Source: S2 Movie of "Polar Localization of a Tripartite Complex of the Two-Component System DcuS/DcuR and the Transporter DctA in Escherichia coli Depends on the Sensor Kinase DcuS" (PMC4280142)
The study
The authors use fluorescent protein fusions and live microscopy to ask where the components of a C4-dicarboxylate sensing system (the membrane-bound sensor kinase DcuS, the response regulator DcuR and the transporter DctA) are found in E. coli cells, and what determines their location.

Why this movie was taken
CitA is a membrane-bound, citrate-specific sensor histidine kinase closely related to DcuS, and was filmed for comparison with it. The cells are exponentially growing E. coli carrying a plasmid (given as "plasmid 442", i.e. pMW442) that makes CitA fused to the yellow fluorescent protein YFP from an arabinose-inducible promoter. The host strain and induction for this movie are not stated in its caption. Single panel, greyscale: brightness is YFP fluorescence, so it reports CitA-YFP. Exposures were taken every 2 s and are played at 5 frames per second; the file has 20 frames. No scale bar or clock is shown.

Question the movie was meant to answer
How is CitA-YFP fluorescence distributed within individual cells, and does that distribution change over time?

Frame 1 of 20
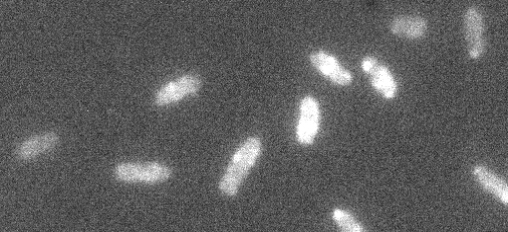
These E. coli cells are making CitA-YFP, a sensor kinase that normally sits in the inner membrane as a dimer. From other work, CitA's periplasmic PAS domain binds citrate, and the signal crosses the membrane to a cytoplasmic PAS domain and kinase, which phosphorylates the regulator CitB to switch on citrate fermentation genes. Its relative DcuS lies close to the cell poles at low expression, and an earlier study reported polar accumulation of CitA as well (both cited in PMC8307970). The movie therefore asks whether CitA has preferred sites here, and whether it stays there or moves over seconds.

At the start, every visible cell contains CitA-YFP, but mean signal differs at least 2.6-fold between the faintest and brightest rods, and the brightest are saturated. Levels are graded, with no clearly uninduced cell. Uneven timing of arabinose induction or differing plasmid copy number probably contributes, though faint, blurred cells may also lie out of focus.

Within cells, the protein is not evenly spread. One strongly expressing cell has a compact polar focus, separated by a dimmer zone from a broad bright region filling the rest of the cell. A rod cut off by the field edge and a fainter rod also have a bright tip. The neighbour of the first cell concentrates signal nearer the cell middle, and several weaker rods look more diffuse and grainy. The foci could be clusters of membrane-bound kinase or aggregates from overproduction; saturation hides detail in the brightest cells. One frame cannot show whether any of this CitA is mobile.

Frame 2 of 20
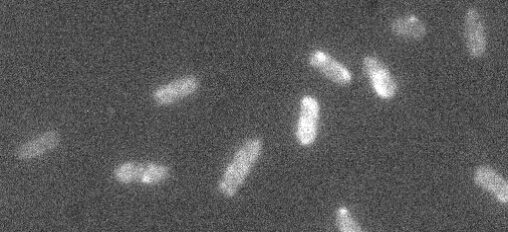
CitA-YFP changes its distribution within a single 2 s interval, so at least some of the kinase is not fixed at one site. The strongly expressing cell loses its compact polar focus, leaving that pole dim and the signal concentrated toward the opposite half. Its neighbour, brightest near the middle before, now has a focus close to one pole and a weaker patch at the other. A third rod now shows two lobes with a bright spot beside a dimmer midcell; this is too fast to be division, so it probably reflects moving fluorescence. Not everything turns over: the rod cut off by the field edge still has its bright tip.

New synthesis and YFP maturation take minutes and cannot explain this. CitA-YFP clusters may be moving or dispersing, though slight cell rolling or movement out of focus could also hide a spot. The lost polar focus would be hard to explain by a large, immobile aggregate unless the cell itself tipped. Every cell also dims, together by about a fifth, probably mostly from photobleaching rather than loss of protein.

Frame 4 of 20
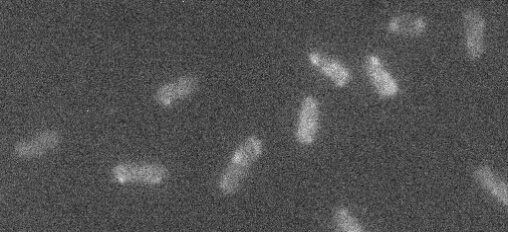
CitA-YFP keeps redistributing over these 4 s, with no pole or midcell site holding it consistently. The cell that looked two-lobed evens out within 2 s, then has a small spot near one pole, so its dim midcell was not a division septum. In the strongly expressing cell, a compact spot near one end fades as another appears at the opposite pole, the same pole that held the focus at the start, while the rest of the cell keeps a broad signal. That pole therefore emptied and refilled, or tipped out of view and came back. Another rod gathers signal strongly at one pole, then loses most of it in 2 s, while the longest cell gains a spot near its middle.

Small, short-lived groups of kinase in the membrane could do this. E. coli inner-membrane proteins diffuse at about 0.01–0.1 μm²/s (PMC3485324), and mobile domains of another membrane protein at about 0.05 μm²/s (PMC4276291), so 2 s allows roughly 0.2–0.6 μm along a cell, only a fraction of its length. One cluster is thus unlikely to have crossed from end to end in a single step; separate clusters forming and dispersing, or wobbling and rolling that brings different membrane into focus, are likelier.

All cells dim, to about half the starting signal by 6 s, consistent with photobleaching. As saturation eases, one of the brightest cells proves to carry CitA-YFP fairly evenly along its length.

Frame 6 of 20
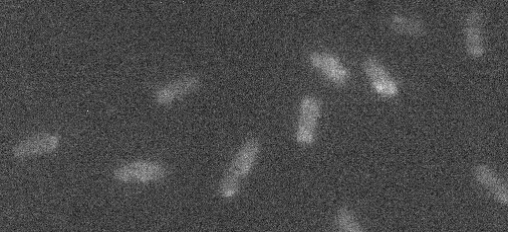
CitA-YFP still shifts within cells, and only a few enrichments outlast a single 2 s step. In one of the paired bright cells, the spot at one pole disappears while signal at the opposite pole tightens into a compact spot, then spreads over that end of the cell. The neighbouring rod, evenly filled at first, brightens at one pole and keeps a weaker excess there 2 s later. Other cells lose their polar spots, and the longest cell goes from a brighter half to a small spot at the opposite pole.

Mobile kinase that gathers loosely and disperses would explain this better than fixed polar anchoring, with poles probably only brief stops. A curved pole also packs more membrane into each image point, so a tilting cell could make one end look enriched without kinase moving; the blurred, tapered ends of one rod suggest some tilting or defocus. Most cells keep a diffuse pool along their length, and continued dimming fits photobleaching.

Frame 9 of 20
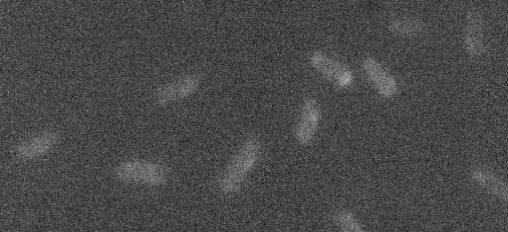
CitA-YFP disperses from one pole while gathering at another, and neighbouring cells do this out of step. In the bright pair, the cell whose signal covered one end loses that excess within 2 s and stays nearly even along its length. Its partner shows a weak enrichment at one pole, then shifts toward the opposite half, and within another 2 s the signal there condenses into a compact polar spot. The short rod next to them and the longest cell both lose their end spots, though the longest briefly regains a weak one at the same pole.

This fits mobile membrane kinase passing through loose, reversible clusters, perhaps slowed briefly at poles. Opposite changes in adjacent cells argue against a field-wide focus shift, but each rod also changes width or outline, so individual wobbling remains a real alternative. As bleaching dims the cells, fine grain becomes mostly noise, and only the larger end-to-end differences are trustworthy.

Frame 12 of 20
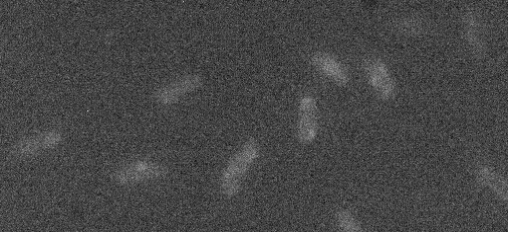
CitA-YFP leaves the pole where it had just gathered, so even the clearest polar cluster here lasts only a few seconds. In the bright pair, the compact polar spot weakens within 2 s and is gone by 4 s, leaving a looser excess in that half that centres on the cell middle by 6 s. Its neighbour does the same in step with it: kinase signal gathers toward one pole, narrows to the tip, then becomes broad and central. The short rod below them brightens at one pole, then weakly at both, while another rod goes from polar enrichment to a midcell patch.

Reversible clustering of mobile membrane kinase still fits, and no stable polar anchor is evident. But the evidence for cell movement is now stronger: the short rod swings its long axis, and the bright pair end up shorter with blurred ends. Their apparent midcell enrichment could therefore partly be poles tipping out of focus. The dimmest cells are nearing background, probably from bleaching plus defocus.

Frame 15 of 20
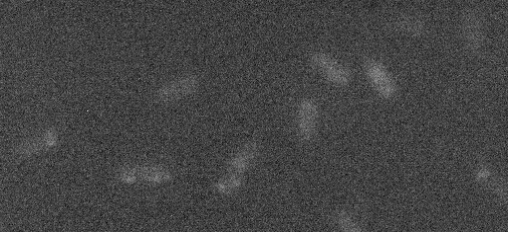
CitA-YFP gathers into polar spots again in several cells, so bleaching has dimmed the kinase pool without abolishing its uneven distribution. In the rod that had a midcell patch, signal first spreads out, then forms a spot at one pole, and 2 s later lies toward both ends with a dimmer middle. The longest cell goes from a central excess to a spot at one pole. A partly visible cell at the field edge holds a polar spot for at least 2 s, and a faint whole rod near the opposite edge gains one at the end. Both spots form where the same cells had brightened at 18 s, so some poles refill even though none keeps its kinase.

The short rod keeps an excess in one half for about 2 s, then dims by about a third and its remaining signal lies toward the other half. This still fits mobile kinase pausing briefly at poles, where curvature or a weak interaction might slow it. However, cell movement also contributes: the midcell-patch rod swings and sharpens as its spots appear, and one of the bright pair, longer again and fairly even, regains about 30% of its whole-cell signal. Bleaching cannot do that and synthesis is too slow, so this cell probably came back toward focus.

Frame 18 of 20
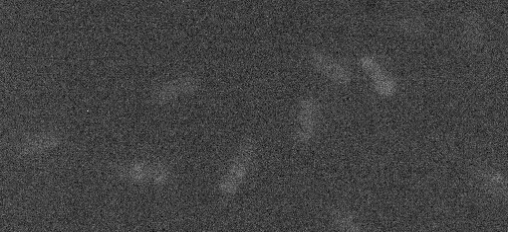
CitA-YFP disperses from most of the poles it had just occupied, so these late polar spots prove as short-lived as the earlier, brighter ones. The faint rod near the field edge keeps its polar spot for one more 2 s step, then loses it. The longest cell loses its compact spot within 2 s and becomes fairly even, but by the end about two thirds of its signal lies in the same half again. The rod with signal at both ends shows the clearest sequence: CitA-YFP shifts into one half, narrows to a spot at that pole, then 2 s later lies mostly around the cell middle with a weaker patch still near that pole. In one of the bright pair, an end-weighted excess gives way to weak signal at both ends.

Mobile membrane kinase in loose, reversible groups would still explain this. However, the short rod broadens while its whole-cell signal holds steady, then loses about a quarter in 2 s; steady bleaching would not produce that step, so it probably moved through focus. With so little signal left, the faintest patterns are unreliable.

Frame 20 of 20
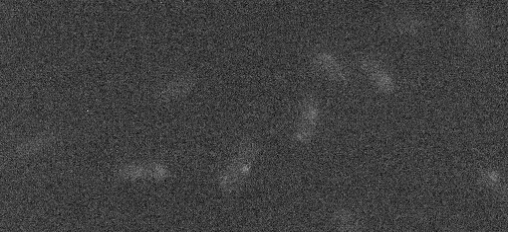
CitA-YFP still shows local clusters forming and fading at the end of the 38 s record. In the short rod, the fairly even kinase pool gives way to a compact spot at one pole, and its whole-cell signal rises by about a third in the same 2 s. Bleaching cannot do that and synthesis is too slow, so this cell probably tilted or moved into focus, and its polar spot may be partly due to that. Within another 2 s it dims again, with most signal toward the opposite half and only a weak patch left at that pole.

The longest cell instead gains a small spot near its middle that stays in place for at least 2 s and sharpens, reaching over four times the cell's mean signal. This stands well above the noise, so enrichment is not exclusively polar. The rod with midcell signal shifts it toward one pole, then spreads it along its length while keeping an excess there.

Mobile membrane kinase in loose, reversible groups remains a reasonable explanation, with brief pauses at poles and elsewhere. The movie shows an uneven, changing distribution without lasting polar anchoring. However, the short rod swings and refocuses as its pattern changes, and only about a tenth of the starting signal is left, so cell movement and noise probably exaggerate the kinase's apparent mobility.

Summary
CitA-YFP is an inner-membrane citrate-sensor kinase, and each rod's signal combines a diffuse pool with local enrichments that form and fade within seconds. At 0 s expression differs at least 2.6-fold between cells, and one strongly expressing cell has a compact polar focus. By 2 s that focus is lost; at 6 s a spot is back at the same pole, and by 8–10 s signal favours the cell's opposite end. At 16 s its neighbour gathers kinase into a polar spot, which weakens over the next 2 s and is gone by 20 s. Polar spots reappear in several rods at 26–28 s and mostly disperse by 34 s, while at 36–38 s the longest cell holds a small spot near its middle.

Mobile kinase in loose, reversible groups, probably pausing briefly at poles, would explain this. New synthesis and YFP maturation are too slow. The overall dimming, to about half by 6 s and about a tenth by 38 s, is probably photobleaching. Swinging, tilting and refocusing of individual cells account for an unknown share of the apparent redistribution: two rods even regain about 30% of their signal for a time, which bleaching cannot do.

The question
The movie answers partly. CitA-YFP is unevenly distributed within many cells, with transient enrichment at one pole, both ends or elsewhere over a diffuse pool, and this distribution changes between exposures. Frames 1, 2 and 4 show one pole losing and regaining a spot, and frames 5–6 show signal at the other end; frames 9–12 show a polar spot fading; frames 15 and 20 show spots at poles and near midcell. Within most cells the pattern in one exposure barely predicts the next. Spots lie only slightly more often near the ends than cell area predicts (about 41% against 34%). No enrichment is held throughout, which argues against permanent polar anchoring, although some poles refill, so a weak polar preference, as reported for CitA in earlier work (cited in PMC8307970), is not excluded. The companion DcuS-YFP movie shows similarly brief spots. The movie cannot establish that individual clusters travel: membrane diffusion allows only roughly 0.2–0.6 μm in 2 s (from rates in PMC3485324), cells wobble, and bleaching leaves many late patterns noisy. The early frames are the most reliable.

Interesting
First, neighbouring cells contain different amounts of CitA-YFP, but the levels are graded and every visible cell is on. Arabinose promoters can switch on at different times in different cells (PMC3935871), which could give this spread; plasmid copy number and focus may add to it. I am fairly sure of the difference, not its cause. Comparing a co-expressed reporter, or a strain with constitutive arabinose uptake, would test it, as would asking whether clustering scales with expression.

Second, compact spots still appear late, when about nine tenths of the fluorescence has gone. The midcell spot at 36–38 s is too strong and too steady to be noise, so a small group containing unbleached molecules is likely; refocusing could still have revealed it. Faster imaging with single-molecule tracking in immobilized cells, alongside a membrane dye to correct for tilt, would test this.

Third, most cells look filled, without a clear membrane rim, whereas some DcuS-YFP cells in the companion movie show one. A different focal plane is a likely reason, but YFP cleaved from CitA could supply a diffuse cytoplasmic pool. Confidence in that alternative is low. Immunoblotting membrane and soluble fractions would test it, and super-resolution imaging could locate the diffuse pool.

